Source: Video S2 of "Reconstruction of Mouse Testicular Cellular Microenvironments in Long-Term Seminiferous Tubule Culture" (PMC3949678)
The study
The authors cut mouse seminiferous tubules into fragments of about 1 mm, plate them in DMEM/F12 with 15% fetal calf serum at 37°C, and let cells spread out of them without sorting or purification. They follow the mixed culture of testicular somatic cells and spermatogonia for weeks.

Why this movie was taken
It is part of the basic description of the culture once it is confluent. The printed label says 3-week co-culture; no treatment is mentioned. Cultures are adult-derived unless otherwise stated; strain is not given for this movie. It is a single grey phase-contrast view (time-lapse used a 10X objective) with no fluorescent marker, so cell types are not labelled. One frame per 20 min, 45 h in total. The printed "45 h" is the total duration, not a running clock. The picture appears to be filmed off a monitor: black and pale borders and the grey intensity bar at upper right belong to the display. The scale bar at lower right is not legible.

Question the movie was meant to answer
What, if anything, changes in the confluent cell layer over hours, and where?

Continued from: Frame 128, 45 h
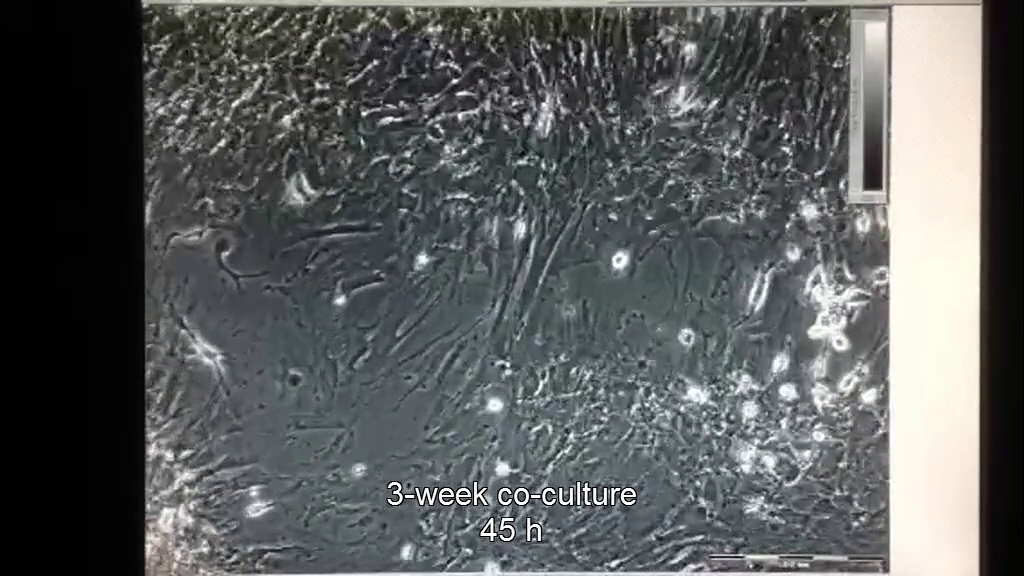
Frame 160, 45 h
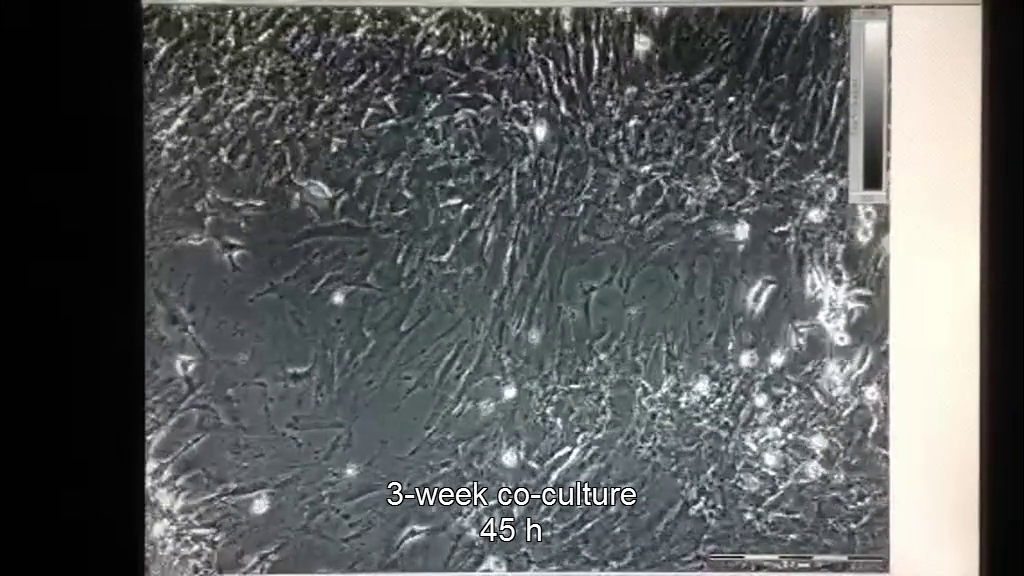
The layer shifts from tearing to respreading, so the gaps now begin to be repopulated. In the far opening, two rounded cells flatten in turn: each loses its bright halo, becomes irregular, then blends into the surface. Respreading fits better than the detachment or division suggested earlier, although very flat daughters could be missed. The thin, lobed cells already outlined there become clearer and broader, so part of the cover probably comes from cells that were in the gap beforehand.

The aligned band does not tear as its load-sharing strands had led me to expect. Its long central strands fade gradually, replaced by shorter spindle cells spaced across a wider front, which suggests that tension relaxed as cells re-formed attachments. A star-shaped, bright knot in the upper layer draws together into a single rounded cell, so cells are still losing their hold elsewhere while the gap respreads.

Recovery is uneven. In the original opening, an elongated cell stretches thin, then compacts, and a curled bridging process shortens. The comb's clump and many rounded cells by the lower ridge remain, perhaps too poorly attached to spread.

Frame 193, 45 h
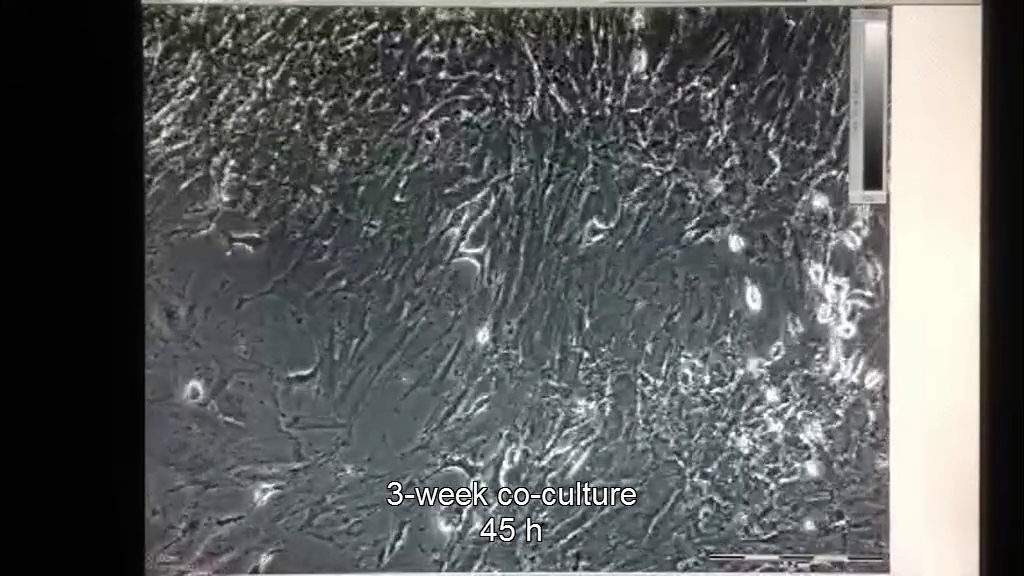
The layer now mostly closes its far opening by spreading, with no wholesale return of the torn ridges. The thin cells' broad, curved outlines give way to a low, finely striated layer continuous with the aligned band, while the ridge positions change little. The cells are probably elongating and aligning with their neighbours as they re-form contacts; migration into the gap could also contribute.

Many rounded cells along the lower ridge and in the original opening fade one after another, fitting respreading, although detachment would look similar. The long-rounded central cell is one of them: it shrinks to a thin ring and is gone in the next image, with neither daughters nor an obvious new flat cell, so detachment or death is at least as likely there. One by the far opening's upper edge flattens, then a rounded cell reappears nearby, so attachment may be reversible. The former spindle cell there compacts into a bright oval, and the comb's clump persists.

Tension has not vanished: small, phase-bright arcs form within the aligned band, probably local contractions, but no large tear follows. At the original opening, the bright mass on the densely packed side disappears, leaving flat cells; it may have spread or withdrawn beyond view.

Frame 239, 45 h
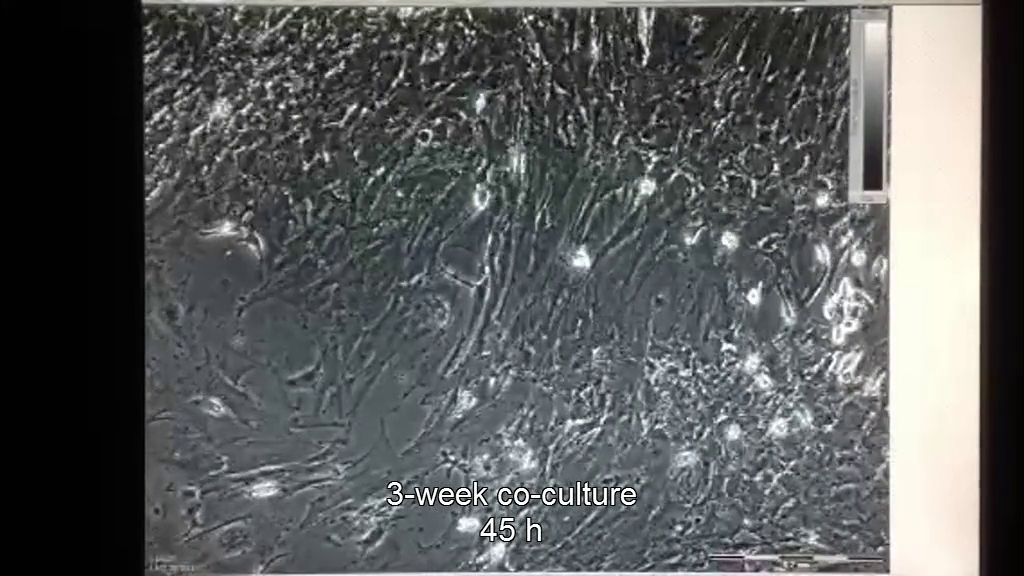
The closed layer keeps pulling on itself, but new breaks in the aligned band now stay small. The arcs I read as local contractions were probably also margins of tiny openings. One lengthens into a narrow loop between two strands, then its lower rim collapses into a compact, bright cell, with another near its upper end, as expected if edge cells lost their grip and recoiled. No wide gap follows, probably because spread neighbours share the load. The other arc shifts toward the original opening and leaves a small space crossed by a thin forked process, while adjacent cells gather into long, curved cables, probably aligned along tension.

In the far opening, the layer smooths, fitting further flattening. The bright oval cell persists, then shrinks, while spindle cells lengthen beside it. Much of the clump remains unspread. Along the lower ridge, rounded cells come and go without clearing. In the original opening, a rounded cell stretches into a spindle, further support for respreading.

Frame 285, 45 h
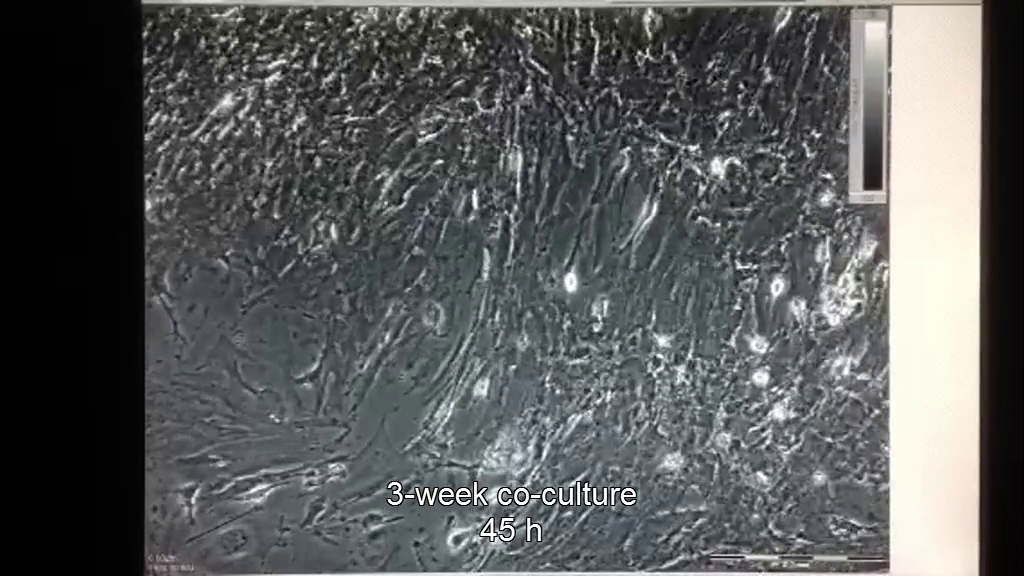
The aligned band seals its small breaks and carries tension as a continuous bundle. The space with the forked process disappears early, and by the end long cells run side by side in a curved stream toward the lower ridge. This supports load sharing among reconnected neighbours, probably through renewed adhesions and actomyosin cables.

Contraction continues locally: near the far opening's upper edge, a bright cell gives way to taut strands that thicken into a bright pair beside a narrow slit, but no large tear follows. Below it, aligned cells begin to extend into the granular lower ridge, blurring the old margin. Several rounded cells there fade, though others remain. At the lower end of the band, one irregular bright cell is followed in the next image by two adjacent rounded cells, which stay paired and then elongate side by side. A division would look like this, but a neighbour loosening and respreading would too.

In the original opening, bright cells also diminish and flat, elongated cells cover more of the surface; respreading or detachment could explain the losses. The comb's clump becomes more compact and granular, with its lower part dimming. Two compact cells in the far opening stay round without visible daughters, so poor attachment seems likelier than completed division.

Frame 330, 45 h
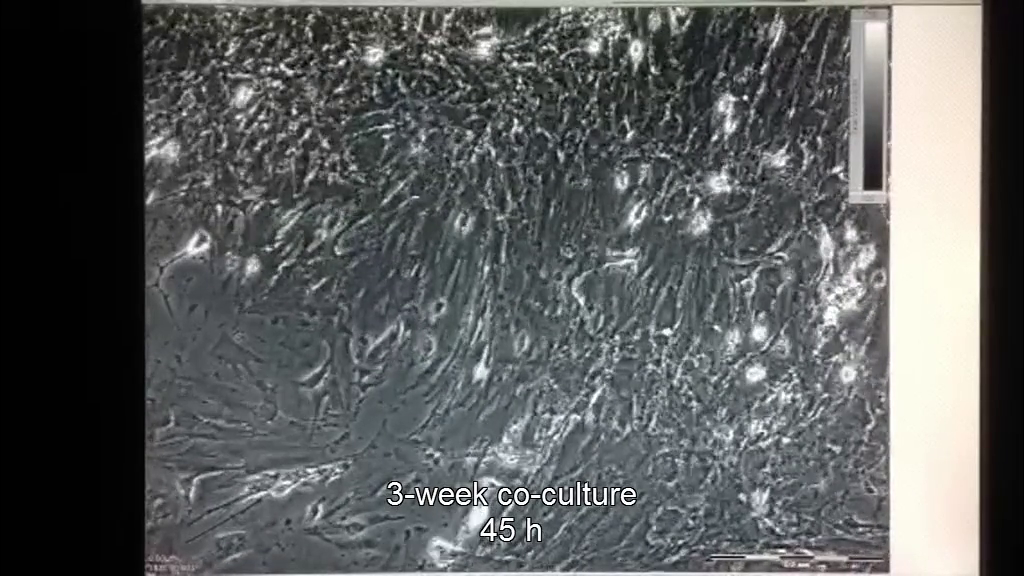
The connected layer now relaxes its main cable into a broader field of aligned cells, while individual cells keep losing and regaining hold. In the aligned band, the long curved bundle gradually gives way to a fan of shorter spindle cells pointing toward the lower ridge. No wide tear follows, so load is probably spread over more cells and attachments. Part of the granular ridge also draws out into streaks along this direction.

Local contraction continues. The bright strand pair by the far opening's upper edge shortens steadily into one compact cell, so it may have been the two sides of a single elongated cell. Below it, a long-rounded cell becomes irregular and disappears as thin curved processes emerge nearby; these later form a bright arch, either a spreading cell or the rim of a small new break.

More rounded cells accumulate through the densely packed upper layer. Division, loosening and death all fit. A small rounded gap beside the original opening appears, then closes. The comb's clump remains unspread.

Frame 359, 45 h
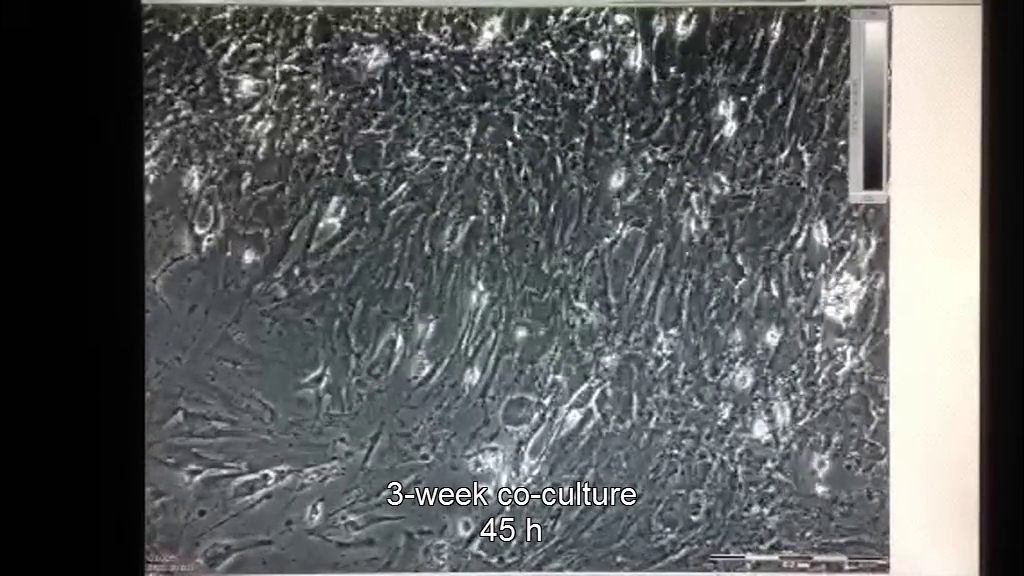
The connected layer keeps turning local contractions into spreading, and its cells line up further across the closed far opening. The bright arch there loses its lower arm and draws into two short parallel strands, which merge into a feathery patch and then fade. No wide gap follows, so it was more likely a contracting cell that respread than the rim of a break, although detachment is possible. Around it, spindle cells become longer and more distinct, probably as they gain adhesions along a shared axis of tension.

Several rounded cells along the lower ridge dim, while others appear nearby, so attachment still turns over without visible daughters. The comb's clump tightens into a compact, granular ball, as expected if its cells hold each other better than the dish.

Beside the original opening, a smooth, rounded space with a thin rim appears midway and persists. It could be a small tension gap or a fluid-filled blister. The neighbouring ridge meanwhile resolves into long, bright spindle cells.

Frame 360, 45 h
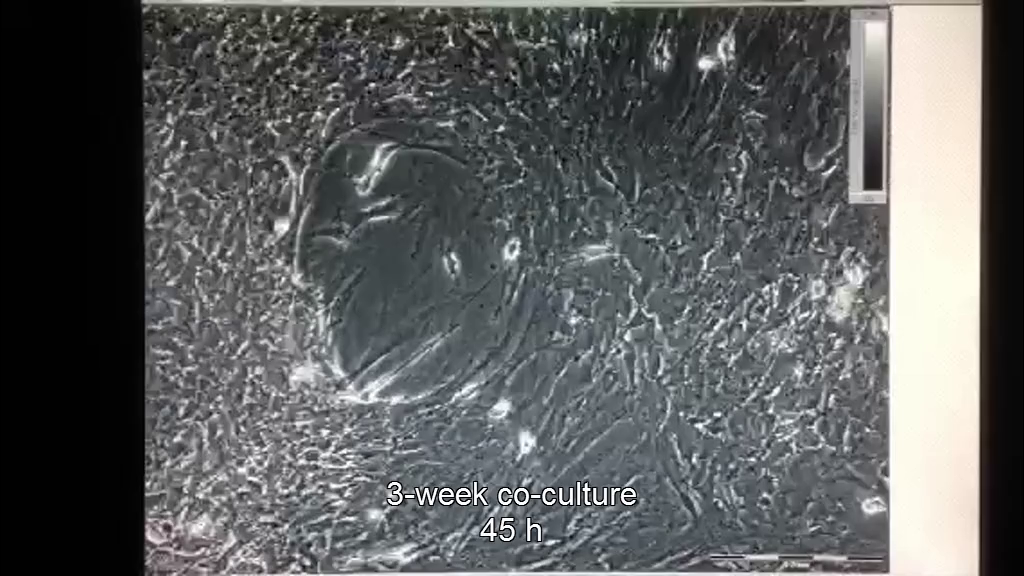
The culture has not rebuilt its opening here: the recording almost certainly loops back to its beginning. Cells across the whole field, including those far from any break, are replaced at once. Living cells could hardly restore that arrangement together, so this change says nothing about new tearing, contraction or fluid secretion. The view is not the first note's image, though. The rim on the densely packed side is a single, complete curve, and cells within and beside the territory differ in shape, so this is probably a slightly earlier moment, before that margin began to lift outward.

The restart does allow a before-and-after comparison. The layer began with a dense mat of small cells pressed around a sharply bounded, tensed territory about 0.2–0.3 mm across. It ended with flat, elongated cells where much of that mat had been on the densely packed side, and with longer, aligned cells across much of the rest. This supports a confluent layer that stores actomyosin tension, fails at weak adhesions, then partly recovers by respreading and realignment, although cell loss or migration may also contribute.

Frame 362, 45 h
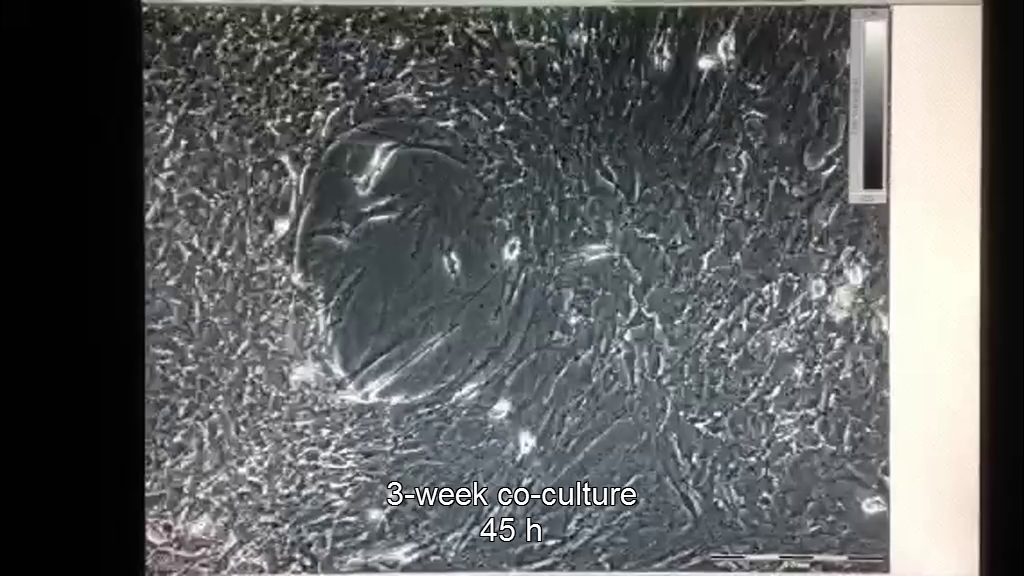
The culture shows no biological change here: the rim, the folds and strands inside it, the small compact cell and the surrounding mat all hold their places. This is one image of the looped recording being held, so the stillness does not show that the layer's tension and adhesion were balanced.

The view does bear on what the territory was. Folds and fine lines converging on its complete, curved rim fit a thin, continuous cell sheet under tension, either stretched flat or lifted by fluid. Sertoli cells secrete fluid in the tubule, and in culture they can form an epithelium with a working tight-junction barrier (PMC7369266). Fluid-transporting epithelia are known to lift into domes over trapped fluid, with actomyosin tension balancing its pressure (PMC10690596), but whether the cells here do so is a guess. Collapse of such a dome could contribute to the early loss of the lines and the outward jump of the rim. Without depth information or markers, neither a dome nor a traction-opened gap can be excluded.

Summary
This mixed testicular cell layer behaves like a tensed sheet: cells pull on neighbours, probably through actomyosin, while adhesion to the dish resists. The printed 45 h does not run, so times are rough estimates assuming even sampling. Each image is held for three or four frames, and only about 100 distinct images are shown, roughly one per half hour at most. Apparent pauses between them are not biological.

In about the first 6 h, the margin of a smooth, rounded territory repeatedly slips outward on its densely packed side, by up to about 90 µm between images. The opening roughly triples in area, while retracted cells pile into a phase-bright rim and elongated cells stay behind. At about 5–9 h, separate gaps open among the aligned cells and merge. At about 10.5 h they extend into a wide far opening spanned by parallel strands. Those strands shorten into a clump at about 13–16 h. From then to the end, rounded cells flatten, thin cells cover the far opening, and spindle cells align across it. Small contractions continue without another large tear.

The final return to the rounded territory is almost certainly the recording looping to an image slightly earlier than its first frame.

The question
The movie answers this partly. The confluent layer does change over hours, and most strongly in particular places: the margin of the rounded territory, then the aligned cells, then the region beyond them. Tearing dominates the first quarter of the movie; respreading and realignment fill most of the rest. The margin's largest displacements are several times faster than the roughly 20 µm per hour typical of cells in other monolayers (PMC13469578), which favours recoil over crawling. What remains unanswered is which cell types act, whether the first territory was a gap or a fluid-filled dome, what happens between images, and exactly when events occurred. One field cannot show how typical this is.

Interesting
1. The rounded territory carries folds and converging lines, as a thin sheet would. When its rim first jumps outward, these lines vanish and spread cells become visible inside. It could be a fluid-filled dome that collapsed, perhaps through Sertoli secretion, or a stretched sheet that tore. Confidence is low. Confocal z-stacks with ZO-1 and SOX9 staining, or blocking ion transport, would test this.

2. The far opening is covered while its torn ridges stay nearly in place. Flat streaks and lobed cell outlines are visible there soon after it tears, so cells left beneath the sheet probably supply part of the cover. Respreading and realignment then probably close it, more than the ridges springing back, but migration and division could contribute. Confidence is moderate. In the study's companion movies, cells of such cultures shift over minutes after angiotensin II, while a vehicle control barely moves, so contractile cells are probably present. Sparse live labelling with a proliferation marker would separate spreading, migration and division; laser cuts with myosin inhibition would test whether tension drives opening.

3. The strands spanning the far opening shorten into a compact clump that stays unspread. Its cells may adhere to each other better than to the dish, perhaps an early step toward aggregates. A companion movie shows part of a cell mat condensing into a compact cluster over weeks, but nothing here shows that this clump would do the same. Confidence is low to moderate. Longer imaging, staining for smooth-muscle actin, SOX9, a germ-cell marker and laminin, and a viability dye would distinguish organised clustering from dying debris.

